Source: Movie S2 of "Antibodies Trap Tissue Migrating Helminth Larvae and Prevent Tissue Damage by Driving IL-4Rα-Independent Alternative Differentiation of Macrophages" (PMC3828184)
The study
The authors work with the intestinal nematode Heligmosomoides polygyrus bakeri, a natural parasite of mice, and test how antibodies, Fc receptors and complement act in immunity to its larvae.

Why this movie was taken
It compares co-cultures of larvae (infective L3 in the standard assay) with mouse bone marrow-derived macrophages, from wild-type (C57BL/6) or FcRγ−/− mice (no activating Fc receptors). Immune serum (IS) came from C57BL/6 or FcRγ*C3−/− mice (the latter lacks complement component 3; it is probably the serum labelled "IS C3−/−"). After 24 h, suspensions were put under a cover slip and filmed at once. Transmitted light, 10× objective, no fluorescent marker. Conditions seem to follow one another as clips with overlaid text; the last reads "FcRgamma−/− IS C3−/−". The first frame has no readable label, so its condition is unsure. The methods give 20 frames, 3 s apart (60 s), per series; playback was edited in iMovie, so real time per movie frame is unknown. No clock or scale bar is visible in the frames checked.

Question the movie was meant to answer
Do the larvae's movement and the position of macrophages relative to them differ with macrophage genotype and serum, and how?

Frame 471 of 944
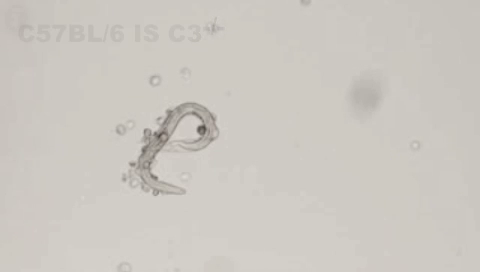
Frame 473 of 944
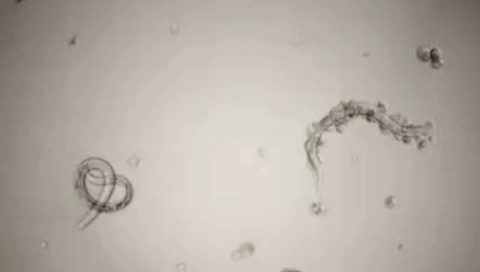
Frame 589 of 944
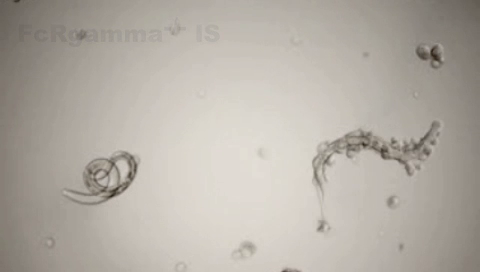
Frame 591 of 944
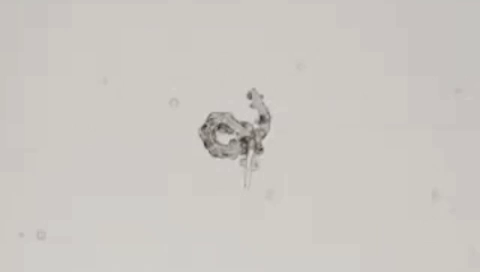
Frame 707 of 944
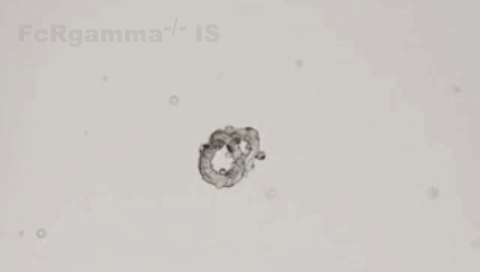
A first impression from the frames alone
A substantial coat does not stop the larva, so adherence and immobilisation may be separate steps. Frames: both coated larvae bend and recoil repeatedly with cells riding along, whereas a thinly coated larva with wild-type cells and complete serum (119-233) holds its coil. Coat thickness therefore does not predict stillness across these worms. Inference: activating Fc receptor signalling may make bound cells release products that disable muscle, beyond simply holding on. Few larvae are shown, and the densest coat is still on a motionless worm.

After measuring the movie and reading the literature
Worm larvae keep moving under an immune-cell coat
In this movie 2 of 2 larvae coated with macrophages lacking activating antibody receptors keep thrashing while 2 of 2 coated with normal macrophages lie still; the source paper already shows, with arginase-1-deficient macrophages, that cells can stick without stopping the larva.

The test this finding needs, bound cells matched between genotypes, could not be made from the movie, and the one automatic count ran against it: 23 and 33 dark blobs on the still larvae, 13 and 16 on the moving ones. That count has a floor of 8-11 on bare worms and misses small pale cells, so it settles nothing; but 'thin coat still, thicker coat moving' is not established.

The motion itself is real. Two of two larvae coated with FcRgamma-/- macrophages in complete immune serum keep thrashing, their outlines changing by 68% and 44% per source image; two of two with wild-type macrophages change by 0.2-0.3%. A hull measure modelled on the authors' agrees. Cells ride along with the body. Two against two larvae is a small sample, and two results caution against reading it as an Fc receptor effect alone: wild-type macrophages with C3-deficient serum also leave larvae moving, and the bare larva beside the coated one moves least of all the movers.

That sticking and stopping are separate steps is already in the source paper. Arg1-deficient macrophages adhere in equal number but immobilise far less (Fig 5A/B). Fig S1 and Movie S4 show such larvae moving with their cells: I measure 3 of 5 moving against 0 of 4 controls. Two of the five are nearly still, and one control changes slightly more than one of these, so the movie alone is weak; the authors' pooled bars carry the point. Ornithine and polyamines slow larvae without cells (Fig 5H).

What is untested is why these two FcRgamma-/- larvae moved. Without FcRgamma, macrophages induce about half the Arg1 (Fig 3A), but fewer also adhere on average, and number predicts stillness (R2=0.59, Fig 4B). Both may contribute. A loose sheath, weaker grip or clip choice are less likely.

One gap remains: whether Fc signalling matters beyond attachment at equal coat. FcRgamma-/- cells with complete serum and wild-type cells with C3-deficient serum have similar mean adherence in Fig 4C, but serum differs. The Fig S4 legend mentions a CD16 case of this kind without showing it, the CD11b/FcgammaRI follow-up could not be opened, and vaccine immunity persists without FcRgamma and C3 (PMC4376884). I score the finding low: motion confirmed, coat comparison not, main idea already published.

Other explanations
1. Cell number alone, about 30%. For: mean bound cells about 24 (WT) v 8 (FcRgamma-/-) in the same experiment (Fig 4C), number predicts motility, R2=0.59 (Fig 4B), and blob counts are lower on the two FcRgamma-/- larvae. Against: Fig 5A/B at equal number; the visible coats look fuller than 8 cells (by eye).
2. Smaller, flatter or weaker-gripping cells, a mechanical difference, about 10%. For: cells look smaller and paler (illumination differs). Against: none seen falling off during 60 s (not tracked).
3. Variation between larvae or choice of 'representative' clips, about 7%. For: n = 2 v 2; the bare neighbour is the slowest mover. Against: pooled bars point the same way (Fig 4D).
4. Cells hold a loose outer sheath while the worm moves inside, about 3%. For: empty thin tail sheath in frames 413, 443, 655, 661. Against: the still WT worm of frame 171 also has a thin pale tail process; cells flex with the body. Not measured.

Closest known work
Nearest opened: PMC3828184 (the source). Same assay, same separation by Arg1 deletion; left as new only an FcRgamma comparison at equal coat, which this movie does not supply. PMC4298127, Antibody-Mediated Trapping of Helminth Larvae Requires CD11b and Fcgamma Receptor I: title seen in a reference list, not in the open collection, not returned by a title search; contents unchecked and may fill that gap. PMC4373753 (passages opened): human macrophages adhere to Ascaris larvae with only 'partial immobilization'; no genotype test in those passages. PMC4376884 (passages opened): vaccine immunity to H. polygyrus is intact without FcRgamma and C3, a different setting that speaks against FcRgamma being needed for trapping in general. PMC10109486 (passages opened): alternatively activated macrophages not sufficient for larval trapping in vivo. PMC12592133 (abstract only): macrophage extracellular traps against Strongyloides larvae.

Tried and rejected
First segmentation took the dark border in vignetted clips and gave false low distances; replaced and repeated. First Movie S4 pass left one of the two larvae in clip c untracked and sampled off the image grid; redone on one image per 5-frame hold with both larvae (one repeated image per clip remains). Blob counts (floor 8-11) and mask roughness (0.005-0.030, coated and bare overlapping) could not rank coats. Searches for a coat-matched FcRgamma test found none.

